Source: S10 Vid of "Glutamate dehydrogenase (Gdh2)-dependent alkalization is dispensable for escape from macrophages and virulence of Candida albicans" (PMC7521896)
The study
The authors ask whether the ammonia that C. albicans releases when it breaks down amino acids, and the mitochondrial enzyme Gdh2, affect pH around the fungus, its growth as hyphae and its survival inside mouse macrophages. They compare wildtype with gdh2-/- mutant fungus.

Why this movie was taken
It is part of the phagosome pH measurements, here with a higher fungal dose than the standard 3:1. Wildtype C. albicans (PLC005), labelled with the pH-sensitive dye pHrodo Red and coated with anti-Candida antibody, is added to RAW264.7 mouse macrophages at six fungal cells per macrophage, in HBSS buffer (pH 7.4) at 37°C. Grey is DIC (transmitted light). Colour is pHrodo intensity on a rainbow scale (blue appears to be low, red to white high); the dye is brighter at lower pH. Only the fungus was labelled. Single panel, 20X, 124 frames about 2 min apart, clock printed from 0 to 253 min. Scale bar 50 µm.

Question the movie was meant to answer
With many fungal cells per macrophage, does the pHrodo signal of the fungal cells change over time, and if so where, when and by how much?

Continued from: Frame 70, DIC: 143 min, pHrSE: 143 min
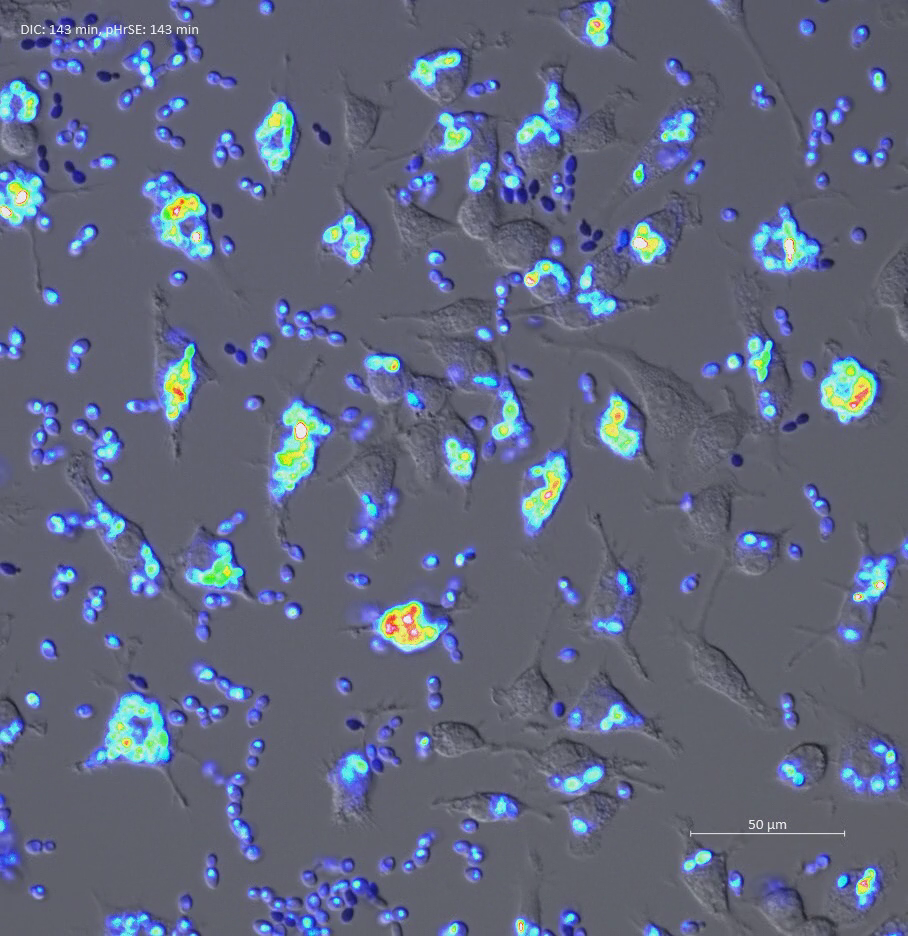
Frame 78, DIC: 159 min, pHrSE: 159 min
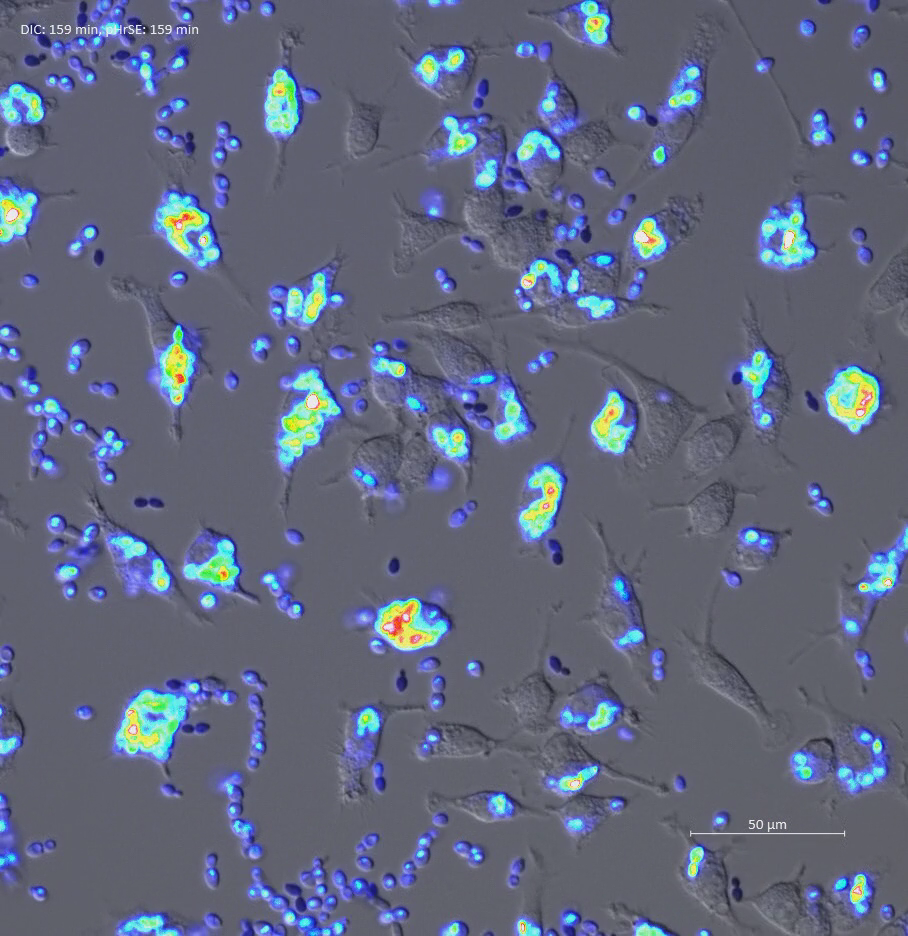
The macrophages are still moving toward and gathering yeasts, and the newly captured pair at lower right keeps acidifying, judging by its signal. From mid at 143 min it reaches high by about 157 min, with mother and bud still side by side, so stacking is not needed. At lower centre, a two-yeast load draws together and climbs from mid to top-of-scale signal, mostly after about 151 min; there overlap could account for much of the rise.

Up and left of centre, the macrophage whose load separated as it flattened crawls toward a nearby group of free yeasts, reaching it by about 157 min. On the way its yeasts draw together again and regain mid-to-high signal. This recovery fits cell shape and stacking better than lasting neutralisation, although re-acidification is possible. Low-signal yeasts now lie along its edge, probably bound but not yet enclosed.

At lower left, the ring-loaded macrophage shifts toward a free chain and contracts, and part of its ring reaches the top of the scale by 159 min.

Most mature loads stay high and free yeasts low, without broad neutralisation. Dye-poor projections now join or extend from several free fungi at left, visible from about 151 min, which makes early germ tubes more likely.

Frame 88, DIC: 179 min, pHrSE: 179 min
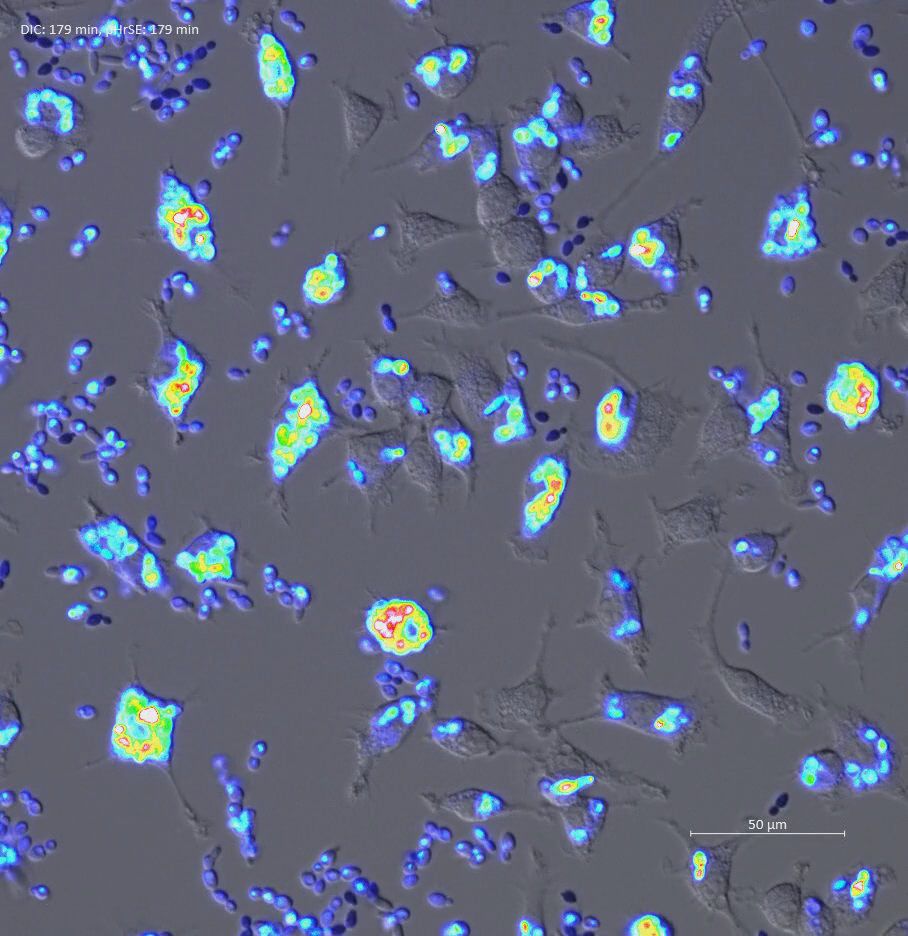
The macrophages are still feeding, and mature phagosome loads remain high-signal. At lower left, the ring-loaded macrophage reaches the adjacent chain of free yeasts, which is mostly gone from its edge by about 169 min. Its ring then broadens into a top-of-scale area by 179 min. Capture is likely, but the new peak could reflect stacking as much as acidification. The elongated macrophage farther up gathers low-signal yeasts at one end into a low-to-mid cluster, as expected for bound or newly enclosed fungi.

Just above centre, a row of yeasts rises from low-to-mid to high signal with fairly little change in spacing, which supports acidification. The resolved pair at lower right stays high, as does the two-yeast load at lower centre. The top-left ring dims as it opens into a crescent, so unstacking may explain that loss.

More free fungi, at left, top left and bottom, now carry narrow dye-poor projections, and several have lengthened since 159 min. Early germ tubes are the likely reading, although elongated buds remain possible. Phagosome expansion by hyphae is still not evident.

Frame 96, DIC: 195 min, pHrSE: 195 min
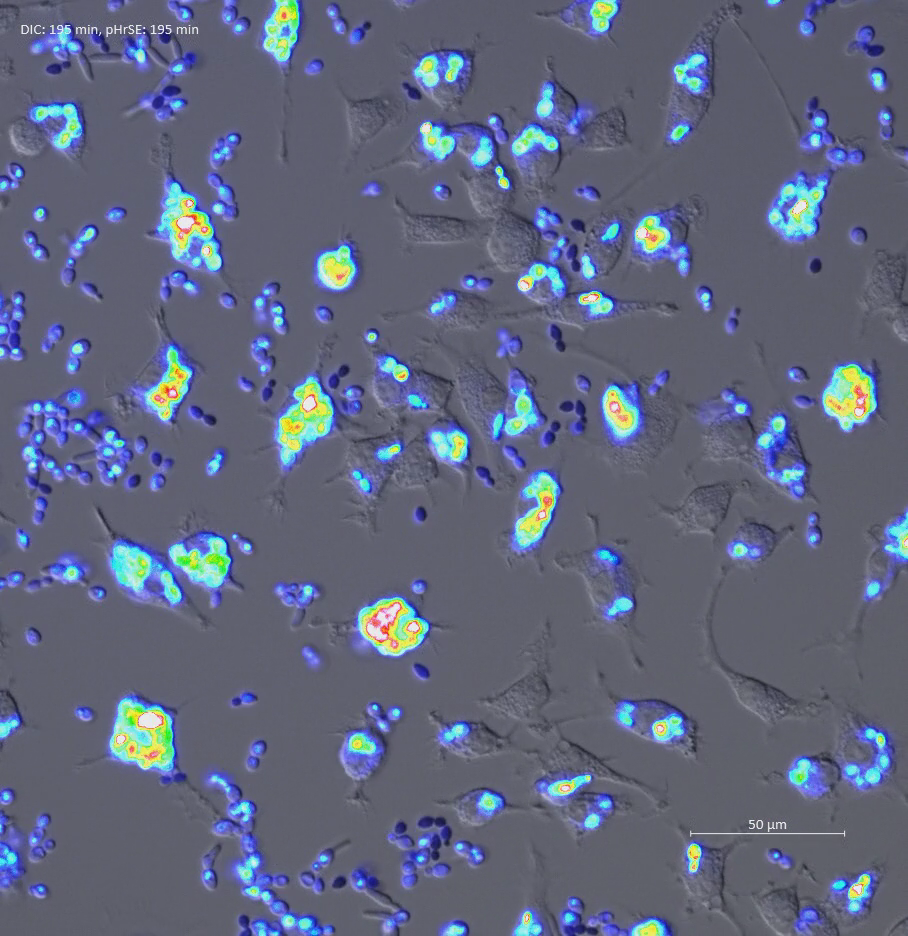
One macrophage near the top now shows capture and brightening in a single resolved pair. A mother-bud pair appears at its edge at about 185 min with low-to-mid signal, moves onto the previously empty cell and climbs to mid by 187 min and high by 191 to 195 min. Mother and bud lie side by side throughout, so stacking cannot explain the rise; sealing and proton pumping within minutes fit well.

Other macrophages are rearranging their loads. Up and left of centre, one rounds up by about 187 min and its load becomes compact and brighter. At lower centre, another rounds by about 185 min, turning separate yeasts into a mid-to-high cluster. Both fit acidification plus stacking. Right of centre, a load moves along its macrophage, separates and dims, so unstacking may explain that loss. Most mature loads stay high.

Free C. albicans cells are now clearly growing as filaments. The dye-poor projections in the top-left group are longer than at 179 min, and similar ones lengthen at the bottom. Neutral pH and 37 °C are known to favour that switch [PMC3953444], and new wall would carry little dye. No filament clearly stretches a phagosome, though bright, packed loads could hide short ones.

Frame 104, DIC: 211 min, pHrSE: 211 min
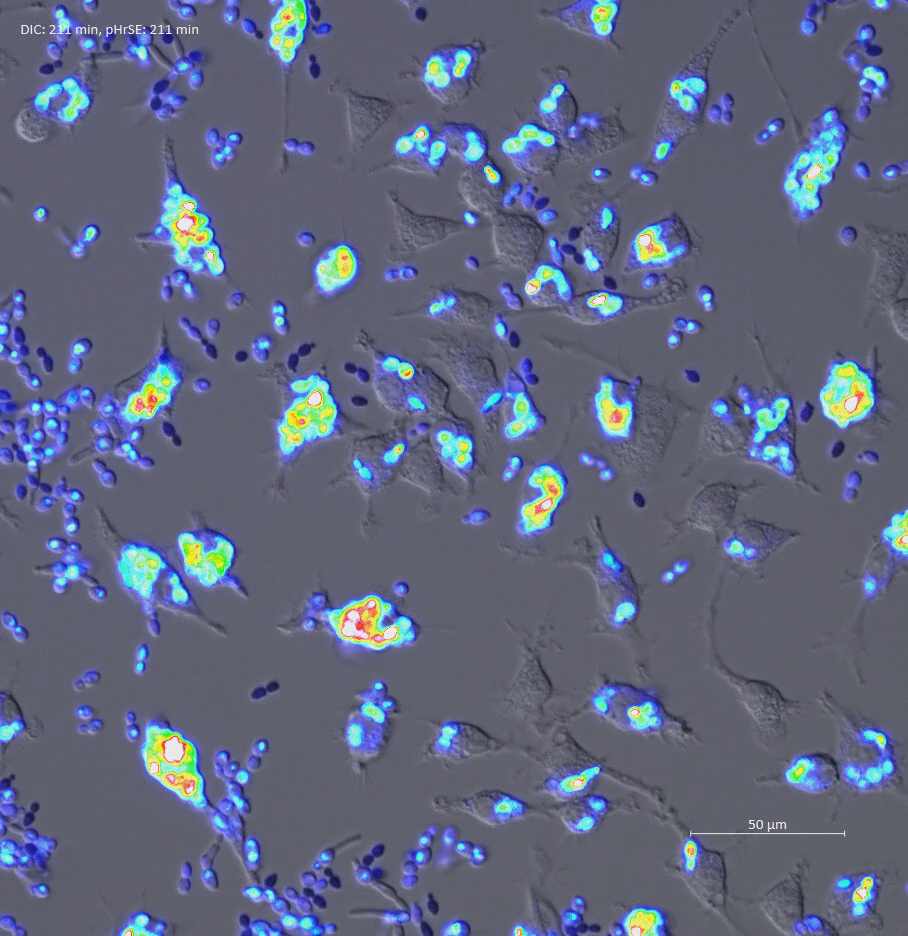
The macrophages keep foraging while free C. albicans cells filament nearby. At lower left, the heavily loaded macrophage already has a thin process against the filament-bearing fungi at 195 min; its body then narrows and crawls along that line, reaching the nearest of them by about 211 min. Its top-of-scale area enlarges by about 203 min as the load packs, so stacking may contribute. Below and left of centre, another loaded macrophage stretches from rounded to elongated; a small free cluster with projections lies against its leading process by about 209 min. Contact is clear, engulfment is not.

Shape again tracks signal in some loads. A small macrophage at lower centre loses its mid-to-high peak by about 201 min as its yeasts separate, while a load right of centre regroups and recovers to mid signal, weakening any case that its earlier dimming was lasting neutralisation. The resolved pair near the top climbs further and the one at lower right stays high, with no stacking needed.

Filaments look longer at the bottom and clearer in the left-hand free groups. Those fungi stay mostly low-signal. Most mature loads remain high, and no filament visibly distends a phagosome.

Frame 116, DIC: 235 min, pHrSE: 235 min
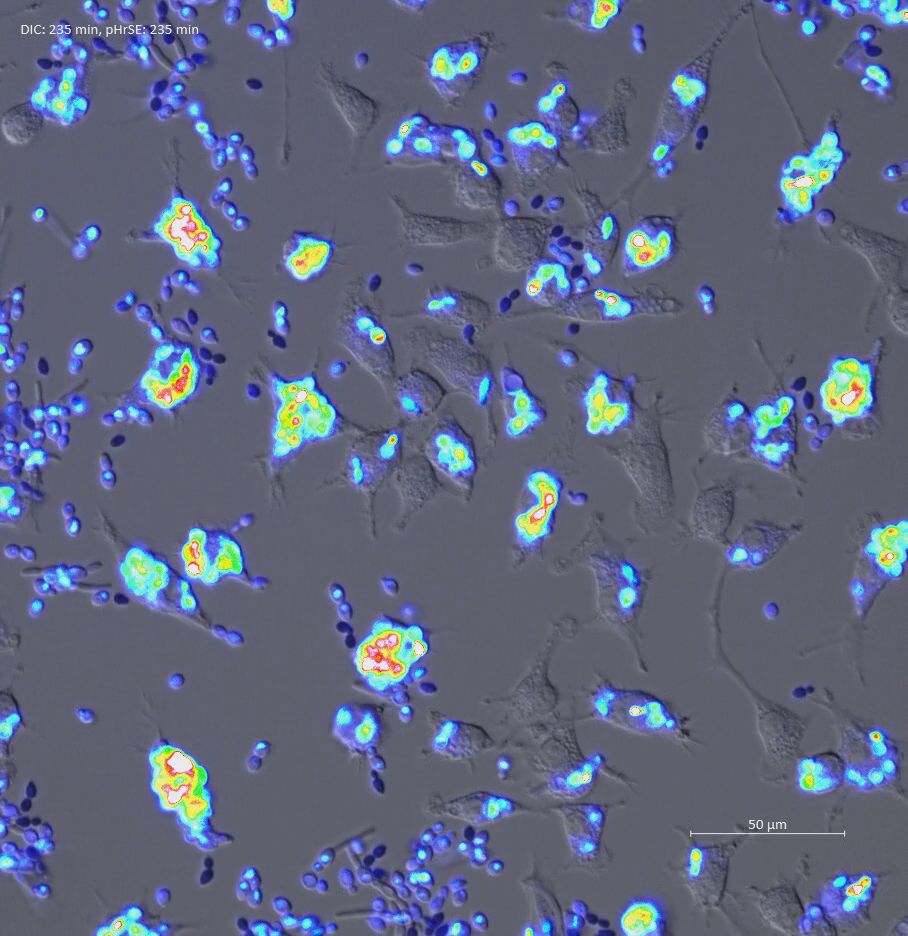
The lower-left macrophage now appears to be taking in filament-bearing fungi. Fungi at its leading end press together against the cell between about 213 and 219 min and brighten from low to low-to-mid, while its load keeps a top-of-scale area. One cell with a dye-poor filament, linked to that end, is pulled up against the macrophage by about 231 min and travels with its tail, a projection still sticking out at 235 min. Because these fungi move with the macrophage, uptake in progress is likelier than passive displacement, although the phagosome's closure cannot be seen.

Other macrophages are retracting and repacking. Below and left of centre, the heavily loaded one withdraws its leading process and rounds by about 223 min, keeping a top-of-scale load, with low-signal fungi still along its lower edge. To its left, a load splits around a clear zone, probably the nucleus, and one side reaches the top of the scale by about 219 min and stays there. Its touching neighbour's load stays near mid signal, so shared medium or drift cannot explain the rise; acidification or local stacking could.

Just right of centre, another load loses its peak as it spreads, fitting unstacking. The resolved pair at lower right slips from its peak but is still high. Most mature loads stay high, without broad neutralisation.

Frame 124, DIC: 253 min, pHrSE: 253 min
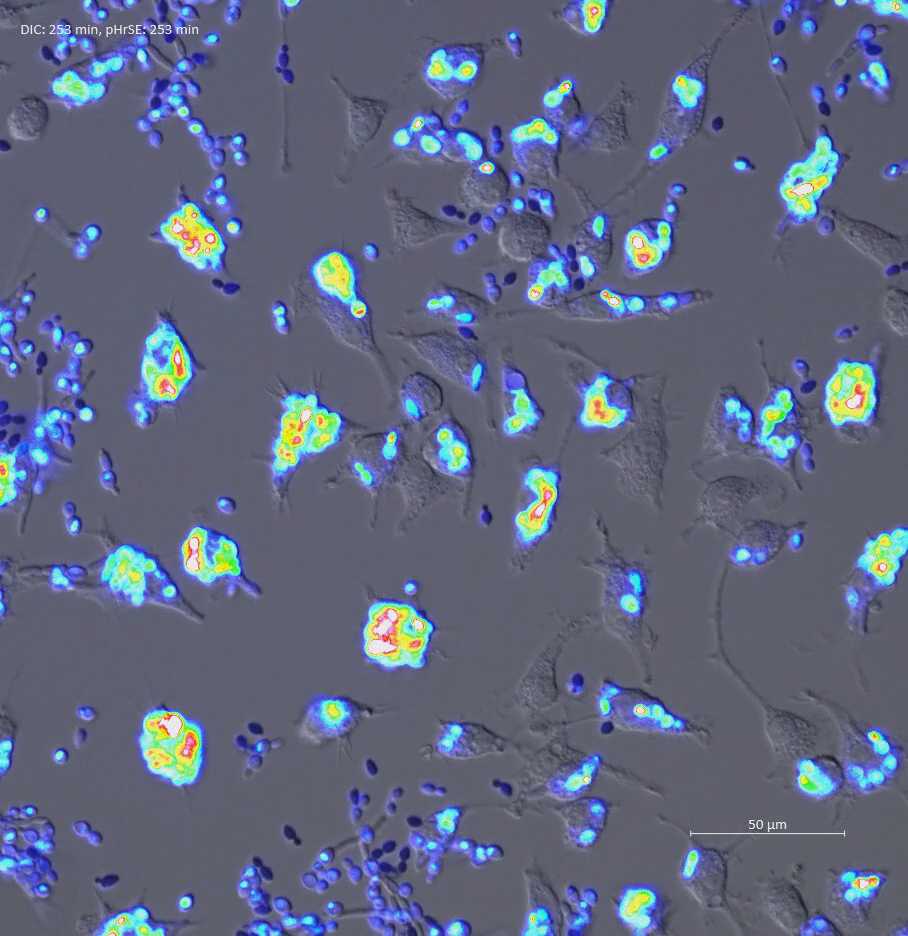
The macrophages are still capturing and repacking yeasts at the end of the recording. The lower-left one draws in the tail carrying the filament-bearing fungi: their projection no longer sticks out by about 245 min, and the cell is rounded by 249 min with its load still high, though its top-of-scale area shrinks somewhat. Engulfment is the likely reading, so filamenting fungi can still be taken in. The horizontal macrophage right of centre extends to a free pair, and by 253 min low-to-mid-signal yeasts lie along that end, probably a late capture. The heavily loaded one below and left of centre loses its edge fungi by about 241 min, taken in or left behind.

Up and left of centre, a rounded loaded macrophage moves against an elongated neighbour by about 249 min; contact is clear, transfer is not. Filaments from a left-hand group reach a mid-signal macrophage without visible engulfment.

Resolved pairs now diverge. The one near the top reaches the top of the scale, whereas the lower-right pair fades steadily from high to mid while keeping its outline. Unstacking cannot explain that fade; a partial pH rise or focus could. Overall, most loads stayed high and free yeasts low. This supports lasting acidification without broad neutralisation, but stacking in packed loads prevents reading the size of their rise as pH.

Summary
RAW264.7 macrophages capture antibody-coated *C. albicans*, probably through Fc receptors, and gather the yeasts into clusters. Known phagosome maturation, with proton pumping and lysosome fusion, would then brighten pHrodo. At 0 min most yeasts were free and low to moderate, with a few already high; more kept settling well beyond 37 min. One yeast on a macrophage rose to high by about 6 min. A central load was bright by 27 min, and others followed at about 59, 69 and 101 min. Separately visible pairs rose at lower right (low at 141 min, mid at 143, high by 157) and near the top (low-to-mid at 185, high by 191–195). By 127 min many macrophages held mid- to high-signal loads, whose peaks then often rose as loads tightened and fell as they spread. A free fungus showed a narrow projection by about 103 min, others by 127–151 min, and filaments were clear by 195 min. From about 213 to 245 min one macrophage drew in filament-bearing fungi, probably engulfing them. No filament visibly distended a phagosome, and no loaded macrophage clearly burst.

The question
Largely answered for where and when, not for pH. The signal rose in yeasts taken up by macrophages, from about 6 min and within minutes to tens of minutes of capture. The share of fungal area at the high end of the scale was about 1% until 75 min, 4% at 127 min and 9% at 253 min. Free yeasts mostly stayed low, and individual stationary ones did not join the rise, which argues against general drift. Rises in the resolved pairs cannot be stacking, so they are the best evidence for acidification. Most loads stayed high to 253 min, which supports lasting acidification without broad neutralisation by wildtype fungus. One exception is the lower-right pair, which faded from high to mid after about 213 min without changing outline; a partial pH rise or focus could explain it. The size of the change cannot be read as pH: the display is uncalibrated, its brightest areas reach the top of the scale, stacking adds signal in packed loads, and dye loading varies. Without a gdh2-/- or 3:1 comparison in this movie, effects of Gdh2 or dose remain untested.

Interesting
1. Uptake is very uneven. Some macrophages are packed by 127 min, while others remain nearly empty at 253 min, even with yeasts nearby. This could mean differing Fc receptor levels or easier feeding after a first capture. The pattern is clear, the cause a guess. Sort macrophages by receptor level, or test whether first capture predicts later uptake.

2. Filaments grow on crowded free fungi but are not clearly seen starting inside bright loads, even where fungi were held for hours. Acidity may slow the switch, or bright loads may hide short filaments; ratiometric work elsewhere found that hyphae do begin within acidic phagosomes [PMC6134096]. Confidence is high outside, low inside. Image a wall stain in 3D, with and without bafilomycin to block acidification.

3. Touching macrophages at left differ: from about 219 min one load has a top-of-scale region while its neighbour stays near mid signal. Phagosomes may mature differently between cells, or packing and labelling may differ. The difference is clear, a pH difference uncertain. Calibrate individual yeasts ratiometrically with a second, pH-insensitive dye, and track LAMP1 on their phagosomes.

